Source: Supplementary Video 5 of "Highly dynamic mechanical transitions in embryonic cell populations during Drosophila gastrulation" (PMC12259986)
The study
The authors use line-scan Brillouin microscopy, coupled to a light-sheet fluorescence microscope, to map the Brillouin shift (a proxy for the longitudinal modulus, a measure of stiffness at GHz frequencies) in living Drosophila embryos, comparing cell populations along the dorso-ventral axis.

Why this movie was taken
It covers the lateral population, the neuroectoderm, in an untreated transgenic embryo; other movies cover ventral and dorsal cells. Cross-section view (YZ re-slice, average of two slices); lateral is top, ventral is left. Top: membranes (CaaX-eGFP, inverted grayscale), with the neuroectoderm cells used for measurement shaded yellow. Middle: nuclei (H2Av-mRFP, inverted grayscale). Bottom: Brillouin shift, colour bar 4.98 (black/purple) to 5.22 GHz (yellow). The printed clock runs from -6.35 to 33.78 min, 20 frames, about 2.1 min apart; zero is probably the onset of ventral furrow formation. Blue scale bar probably 50 µm, as in the matching figure.

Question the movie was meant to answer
How do the position and shape of the lateral cells and their Brillouin shift behave over time during gastrulation?

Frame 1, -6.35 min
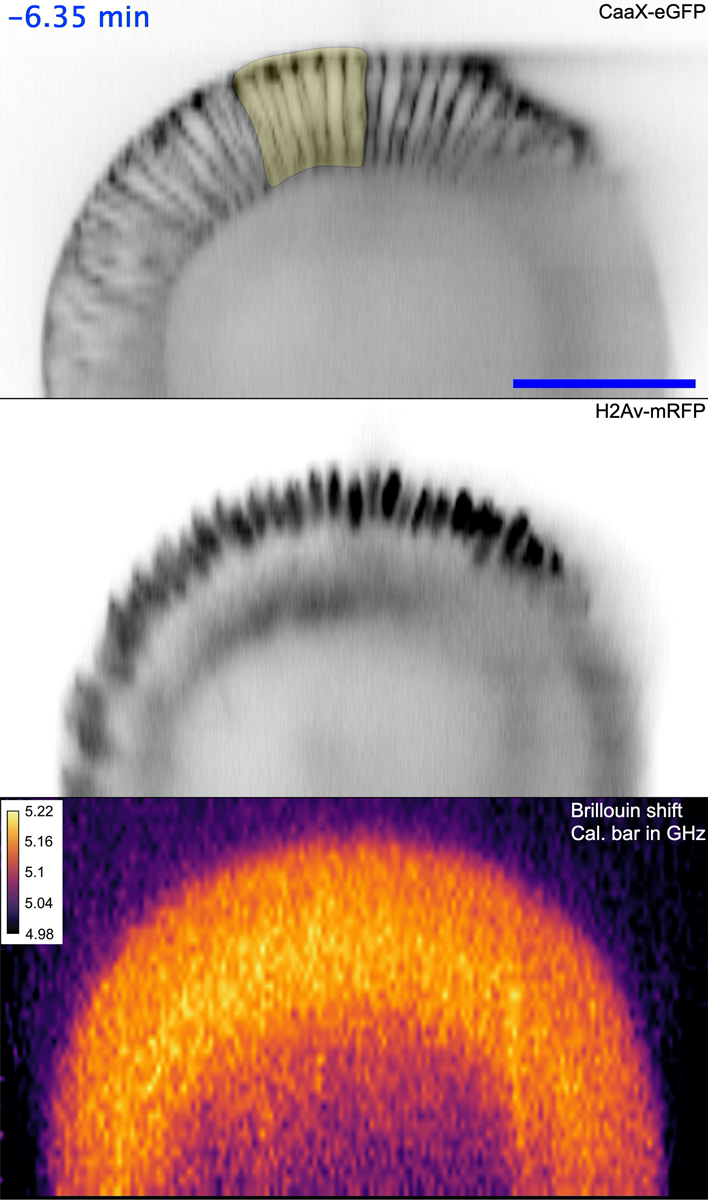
This is a Drosophila embryo at the end of cellularisation, its single-layered epithelium wrapped around a central yolk. Dorso-ventral patterning has already assigned fates. Ventral mesoderm will constrict its apices through actomyosin and fold inward, and dorsal cells will flatten and spread. Between them, the lateral neuroectoderm stays on the surface and is known from other work to be drawn toward the ventral midline as the furrow swallows the mesoderm. The experiment asks whether these cells' longitudinal modulus, read as Brillouin shift, changes as they move and deform, although that shift also depends on refractive index and density, so composition can contribute.

The tissue is still at its pre-gastrulation baseline. CaaX-eGFP outlines tall, narrow, nearly parallel neuroectoderm cells, about 32 µm high if the bar is 50 µm, with no furrow in view. H2Av-mRFP nuclei form an elongated row near the apical surface, leaving the basal cytoplasm free of nuclei; the fainter, deeper H2Av band lies just beneath the cell bases and is probably histone stored in the cytoplasm at the yolk boundary. The Brillouin shift is already graded along the apico-basal axis, highest below the nuclei toward the cell bases and lower in the central yolk, with no obvious neuroectoderm-specific difference yet.

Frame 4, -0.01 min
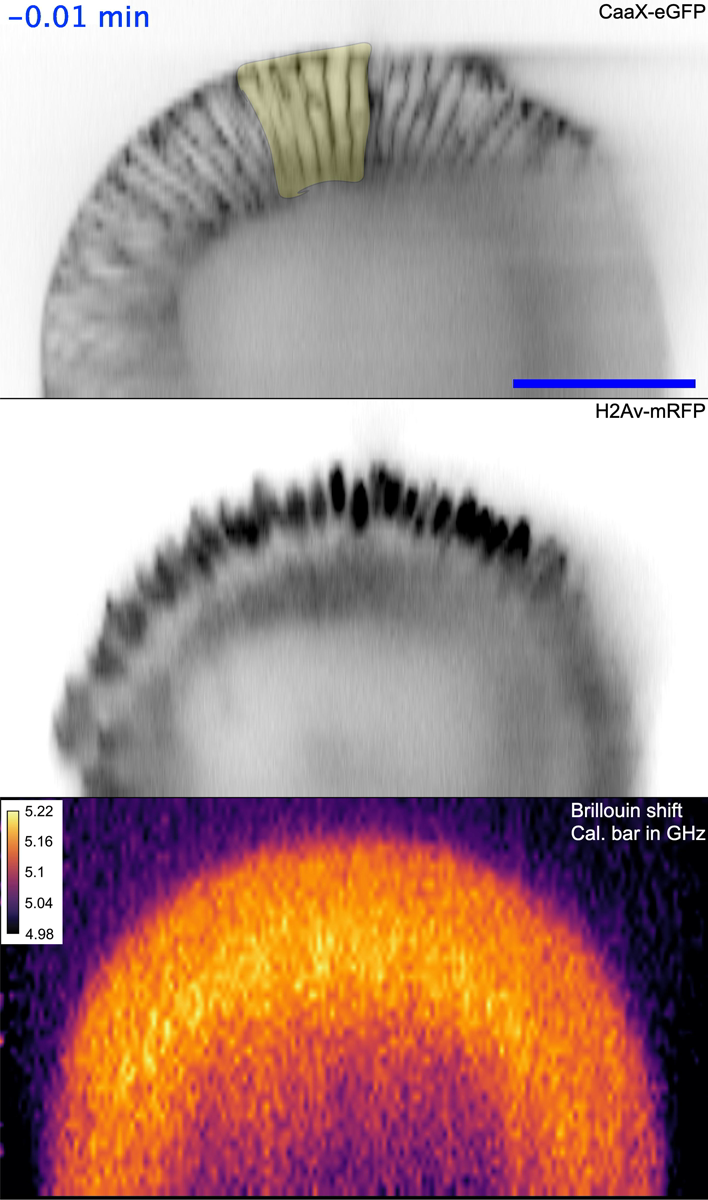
The neuroectoderm cells are still completing cellularisation rather than gastrulating. They lengthen from about 32 to 36-37 µm (if the bar is 50 µm) while their apical width and position barely change, and their bases push further toward the yolk. Continued ingression of the lateral membranes, fed by vesicle delivery, probably drives this, so the membrane front was not quite finished at the first note.

The deep H2Av band broadens apically, narrowing the clear zone beneath the nuclei. Maternal H2Av is known to be stored on lipid droplets, which move back apically along microtubules around the start of gastrulation. Droplets are thus a better guess for this band than free cytoplasmic histone.

Near the ventral midline, nuclei now sit at staggered depths, perhaps early mesodermal displacement, but blur there leaves this uncertain and no furrow is visible. The neuroectoderm's Brillouin shift keeps its subnuclear maximum without a clear rise, so this lengthening brings no obvious change in longitudinal modulus.

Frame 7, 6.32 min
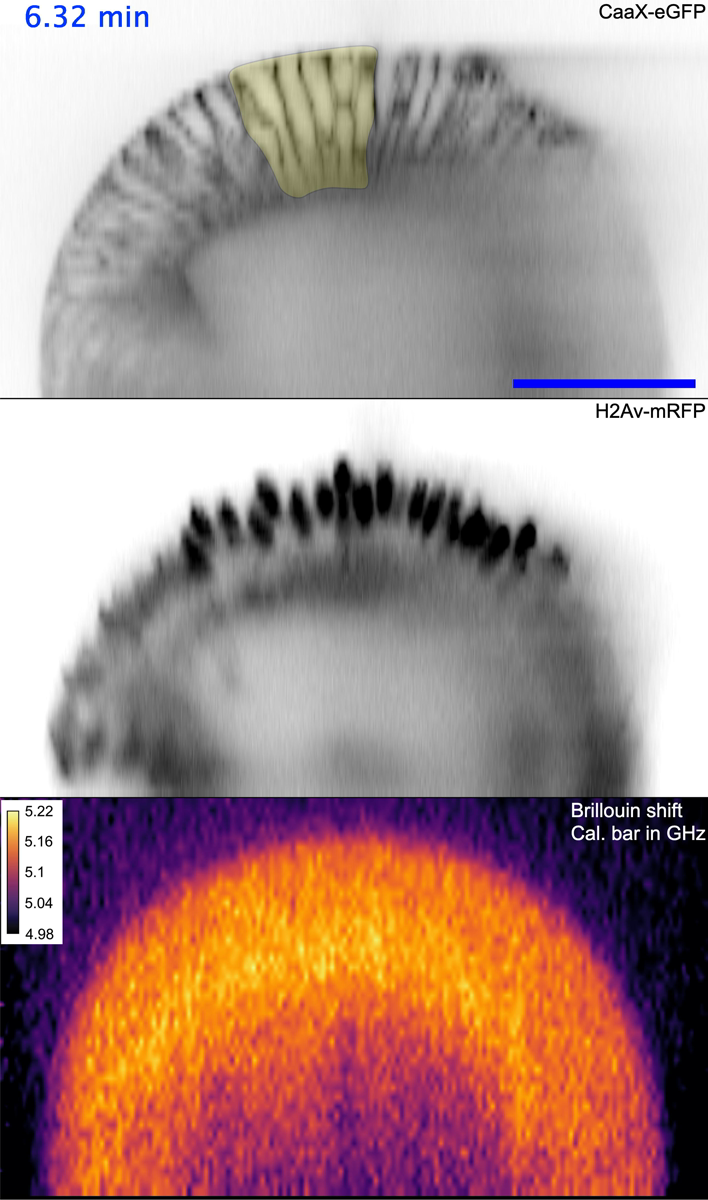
Gastrulation is now under way on the ventral side. The mesoderm is moving inward: the ventral epithelium's basal edge bulges progressively into the yolk, H2Av signal accumulates deeper, its inner edge advancing about 12 µm since time zero, and the outer nuclear layer curves in at the edge of view. This supports the earlier suspicion that the staggered ventral nuclei marked the start of displacement. Apical actomyosin constriction, with cytoplasm pushed basally, is the known driver, although myosin is not imaged here.

The neuroectoderm hardly responds. Its cells shift by no more than a few micrometres and their height rises only slightly, to about 38 µm. The outlined apical side widens by about 10%, but the cells' own membranes and nuclei spread by only 3-5%, so most of that widening probably comes from where the group's edge was drawn. This fits other work in which lateral cells stay still during initial furrow formation, while non-constricting peripheral mesoderm takes up the shrinkage of the constricting cells [PMC4846315].

The neuroectoderm's Brillouin shift keeps its subnuclear maximum with no clear change, so the start of furrowing has not visibly altered its longitudinal modulus.

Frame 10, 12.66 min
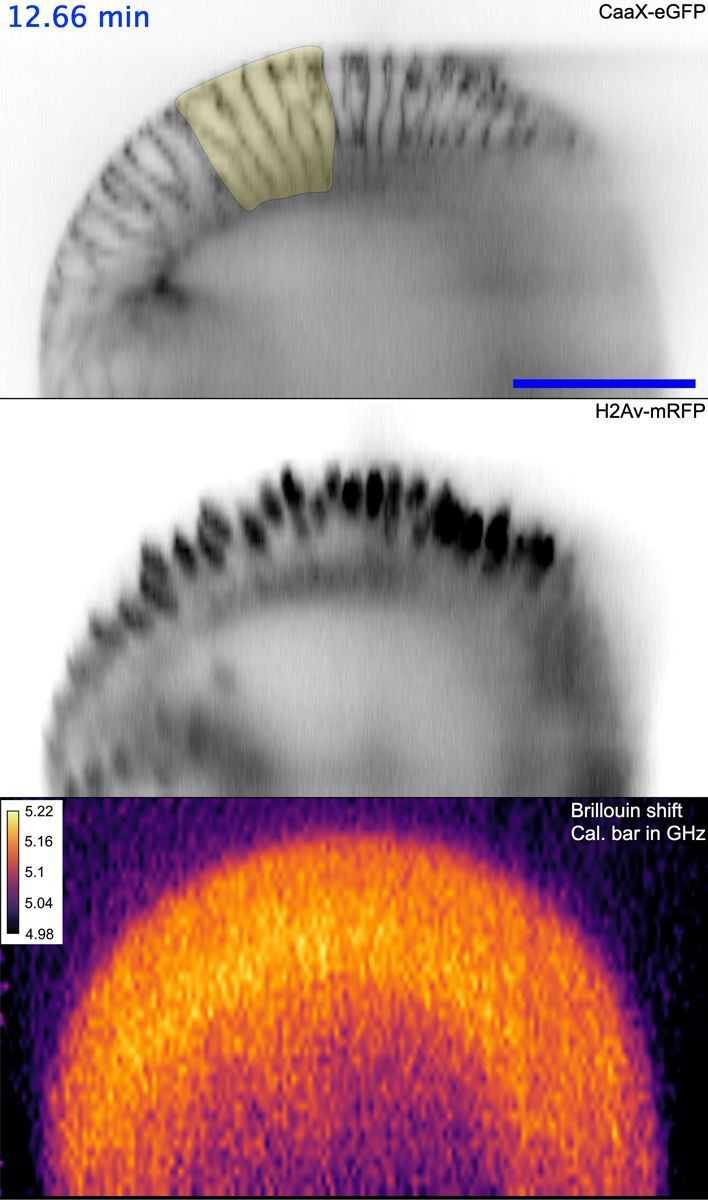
The neuroectoderm is now being carried ventrally as the mesoderm internalises. It moves slowly until about 8.4 min, then at roughly 3-4 µm/min, so that its apices end about 15-17 µm closer to the ventral midline, and its nuclei travel with them. The mesoderm's H2Av signal pushes further into the yolk, while CaaX-eGFP sharpens into a focus, probably a basal cleft between ectoderm and infolded mesoderm. Being pulled by the mesoderm fits this timing, but in other work the movement also helps the furrow deepen: blocking it halts internalisation [PMC4846315]. Dorsal tissue may also yield or push.

The neuroectoderm translates far more than it deforms. Its cells tilt around the embryo's curve but stay tall (about 37 µm) and wedge-shaped, and the ventral and dorsal halves of the group advance by nearly the same distance. They therefore behave as a cohort, as described for lateral cells elsewhere [PMC4846315]. The dorsal cells following behind appear slightly shorter, consistent with early flattening, so they may absorb much of the strain.

The Brillouin maximum stays beneath the nuclei without a clear rise, suggesting that fast displacement alone does not visibly change these cells' longitudinal modulus.

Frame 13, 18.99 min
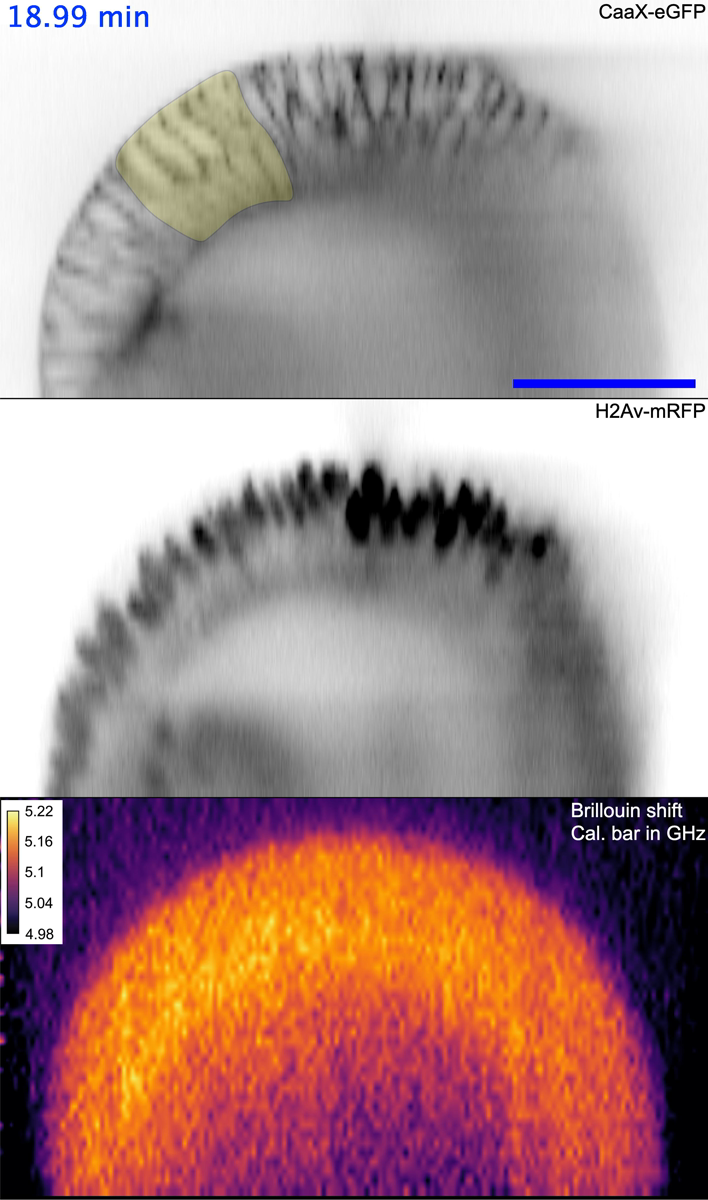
Mesoderm internalisation is finishing, and the neuroectoderm is closing in behind it. Its apices travel another 23-26 µm or so ventrally, at a steady 4 µm/min or slightly faster, the fastest movement so far, and the group's ventral and dorsal halves advance together. The inner edge of the mesoderm's H2Av signal gains about another 12 µm, so displacement and internalisation are still coupled in time. Convergence during early germband extension could also contribute, but intercalation along the body axis cannot be followed in this section.

The cells keep their shape as they move, with height falling only slightly, to about 36 µm. The CaaX-eGFP focus lengthens into an oblique line beside the H2Av-rich mesoderm, supporting an ectoderm–mesoderm cleft.

Behind the group, large H2Av-bright nuclei arrive, crowded and at staggered depths. This crowding sits poorly with my suggestion that uniformly flattening dorsal cells absorb the strain, though cells flowing through the section could produce it.

The Brillouin maximum remains subnuclear, with no clear change in the neuroectoderm's shift despite continued displacement.

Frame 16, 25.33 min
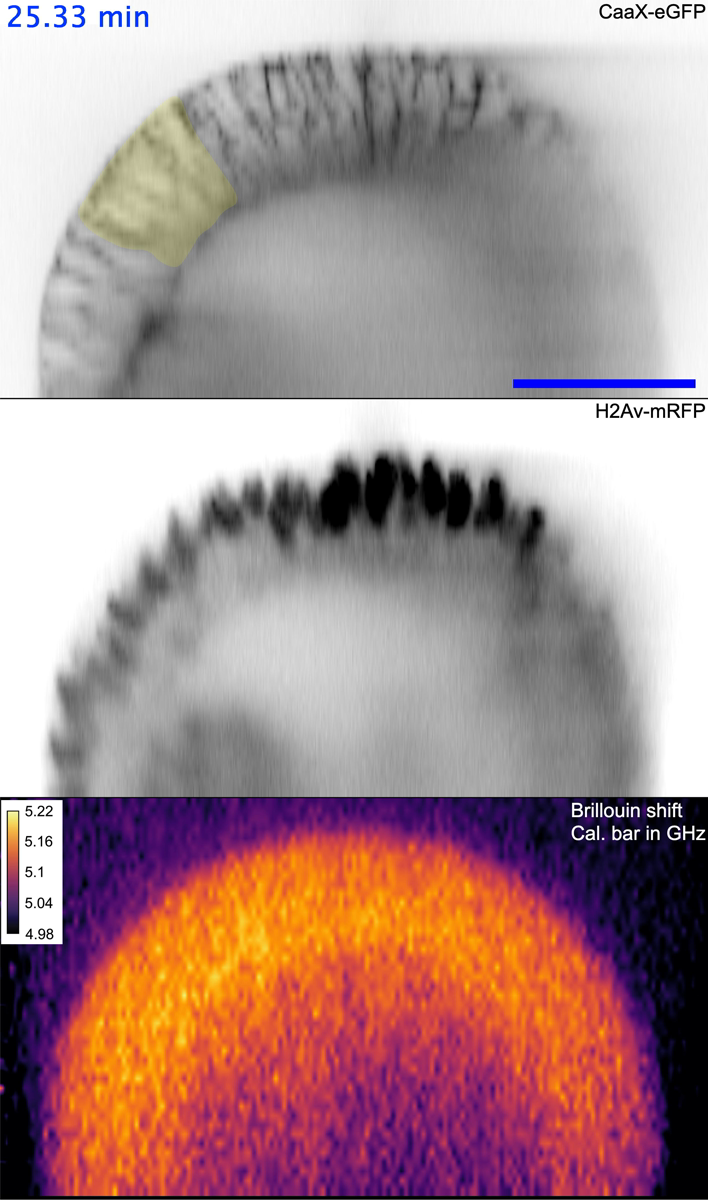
The neuroectoderm keeps moving ventrally although the mesoderm has stopped deepening, so the furrow's pull is a less sufficient explanation. Its cells travel about another 20 µm, still at about 4 µm/min until 21.1 min and then at about 3 µm/min, slowing gradually without a pause. Meanwhile the H2Av-rich mesoderm retreats by about 8 µm from its deepest reach and its border softens. Convergence during germband extension is a likely driver of the continuing movement, though this section cannot show intercalation or flow along the body axis.

The neuroectoderm cells shorten from about 36 to 31 µm, while their apices widen at most slightly. Tissue spreading out of the section could account for lost height. The cleft's CaaX-eGFP focus fades and shifts slightly ventrally, perhaps as ectoderm and mesoderm settle together.

Behind them, the H2Av-bright nuclei space out into a clearer single row, easing the earlier crowding.

The neuroectoderm's Brillouin shift does not rise as the cells shorten. It slips by about 4 MHz, but the central yolk also falls, by about 2 MHz, so this is too small and too widely shared to read as softening. The maximum stays subnuclear.

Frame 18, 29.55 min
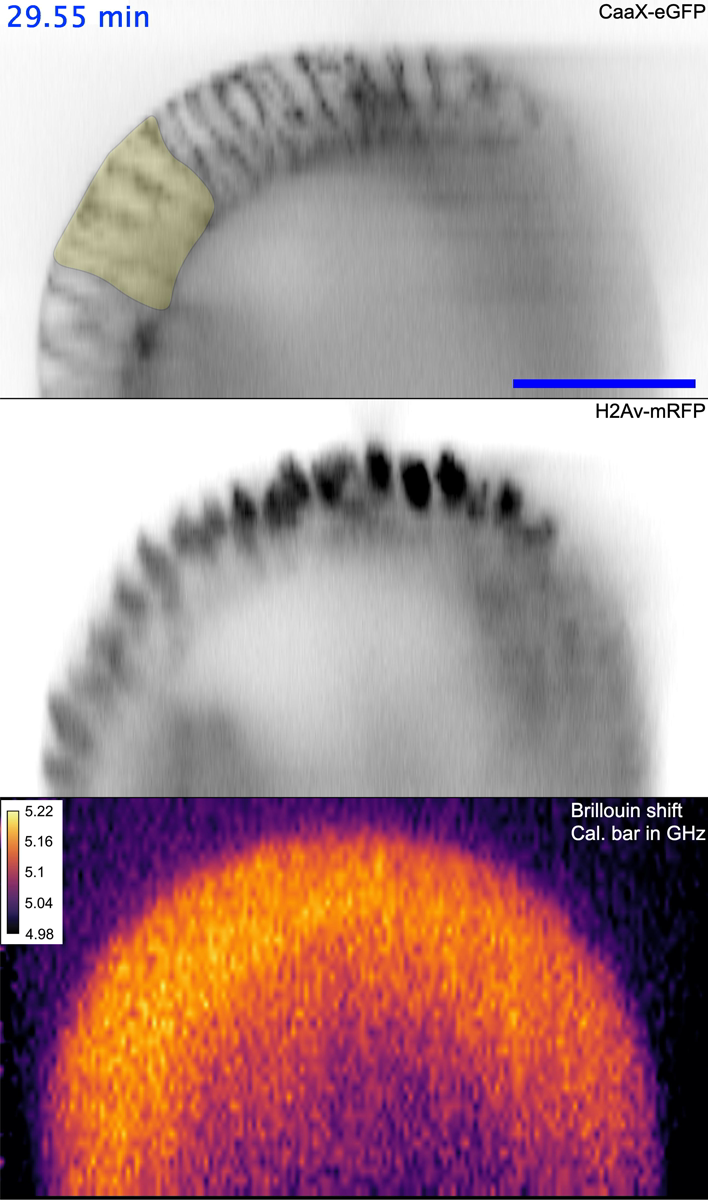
The neuroectoderm's ventral movement is now slowing gradually. Its cells advance about 10 µm in these four minutes, at roughly 2.5 µm/min, compared with about 3 µm/min before. The outlined group looks wider, apically from about 42 to 47 µm in a straight line and at its base from about 26 to 33 µm, but measured along the curved surface its apical side barely changes. The membranes and nuclei inside do not spread apart to match, so this is weak evidence for real widening and does not argue against convergence. Cells entering the section or outlining differences could account for the extra area. Height stays near 31 µm, so the earlier shortening has not continued.

The H2Av-rich mesoderm keeps receding, by another 6 µm or so, while the CaaX-eGFP cleft becomes more compact. The internalised mesoderm may be starting to collapse and settle against the ectoderm, as it does later in other work.

The subnuclear Brillouin maximum remains a recognisable band. The neuroectoderm's mean shift is about 2 MHz lower than at 25.33 min, close to frame-to-frame noise and matched by the yolk, so it shows no change specific to these cells as they slow.

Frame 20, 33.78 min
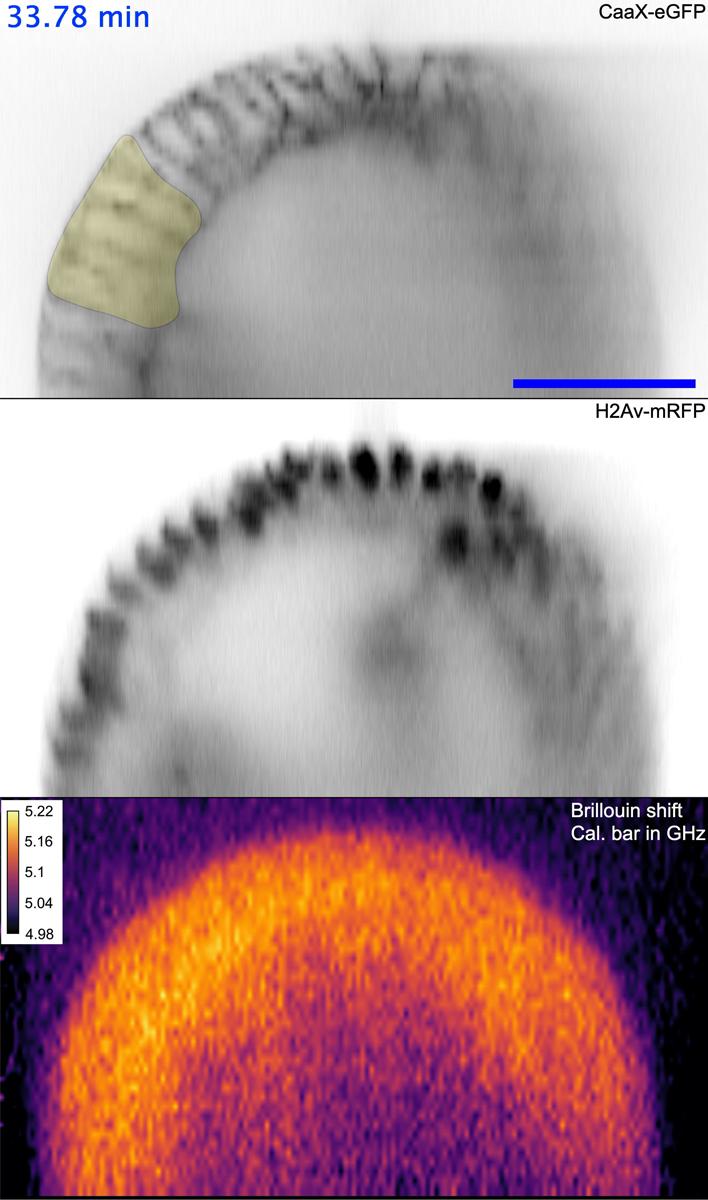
The neuroectoderm continues ventrally at a steady rate, a little under 3 µm/min, covering about another 12 µm, so it has not come to rest by the end of the recording. The cells translate with little further deformation: apical width stays near 47 µm and height at roughly 30-31 µm. Some of their nuclei overlap in section, which may be crowding but does not show division. The epithelium behind them thins to about 28 µm, as expected if dorsal ectoderm is flattening.

On the dorsal side, H2Av-bright nuclei appear beneath the surface layer by 31.7 min and sharpen, with a diffuse H2Av patch deeper in the yolk. This is probably invaginated tissue entering the section, either a dorsal fold or posterior midgut carried by germband extension; the posterior midgut folds in dorsally at similar times in another embryo from this study. Yolk nuclei could explain the deeper patch.

Ventrally, mesodermal H2Av recedes and the CaaX-eGFP cleft thins and shifts ventrally, consistent with settling or spreading mesoderm. The neuroectoderm keeps its subnuclear Brillouin maximum, but its mean shift slips again, to about 5.148 GHz, roughly 13 MHz below its starting value. The central yolk has fallen by a similar amount, about 14 MHz, so the decline is shared across the section. It may reflect embryo-wide composition or measurement drift as well as a real fall in modulus, and it does not show a change confined to these cells.

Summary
The Drosophila neuroectoderm stays on the embryo's surface while the mesoderm folds inside, and moves ventrally to take its place. From -6.35 to about 0 min the lateral cells finished cellularising, lengthening from about 32 to 36-37 µm without moving. By 6.32 min the ventral tissue bulged into the yolk while the neuroectoderm stayed almost still and was stretched by no more than about 5%. Ventral movement then began, reaching about 4 µm/min between 12 and 21 min, and slowed gradually to 2-3 µm/min without stopping, totalling roughly 80 µm along the surface. The mesoderm reached its deepest point near 19 min and then receded by about 20 µm. Furrow pulling could explain the first phase. Germband extension probably contributes later, but this section cannot show it. Height peaked near 38 µm and fell to about 30-31 µm. Throughout, the Brillouin shift was highest beneath the nuclei; its mean in these cells was flat to about 19 min, then declined slightly along with the yolk. Late on, H2Av-bright nuclei appeared below the dorsal surface.

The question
The movie answers position and shape clearly, stiffness only partly. Frames from -6.35 to 6.32 min show a stationary group growing taller. Frames at 18.99, 25.33 and 33.78 min show it displaced ventrally as a cohort and shortening to near its starting height; the outlined group also widens, but cells entering the section or differences in outlining could contribute. The mean Brillouin shift of the shaded cells stays within about 5.159-5.163 GHz up to 18.99 min, through the fastest movement, then falls to about 5.148 GHz at 33.78 min. For comparison, the mesoderm of the companion ventral recording rises by about 12 MHz as its furrow folds, so a rise of that size would have shown. The late fall of about 13 MHz is matched by the central yolk, so it cannot be assigned to the neuroectoderm or read as softening, and refractive index and density also affect the shift. The same measurement across several embryos, with a reference for drift, would be needed.

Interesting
1. The highest Brillouin shift lies in the subnuclear cytoplasm, not at the nuclei. Dense organelles or basal microtubules could raise it. I am confident of the pattern, unsure of the cause. Co-imaging organelle and microtubule markers, depolymerising microtubules and mapping refractive index would test this.

2. The deep H2Av band starts just below the cell bases, moves and broadens apically around 0 min, is strongest near 6 min and largely fades by 33.78 min. Lipid droplets, which bind H2Av through Jabba [PMC6089599] and switch from net basal to net apical transport in cycle 14 [PMC2582182], probably carry it. The change is clear, the droplet identity a guess. In a companion embryo labelled for the droplet protein Lsd2, droplets still line the cell bases at 32 min, so the fade may reflect histone leaving droplets, or its loss, rather than droplets disappearing. A droplet dye, or embryos lacking Jabba, would test it. The persisting Brillouin maximum suggests droplet-bound histone is not its source.

3. The neuroectoderm keeps moving after the mesoderm stops deepening, by about half of its total path, so a second force may act. I am confident of the timing, unsure of the force. Whole-embryo tracking in mutants lacking germband extension, or after laser isolation from the mesoderm, could separate convergence, dorsal pushing and residual furrow pull.

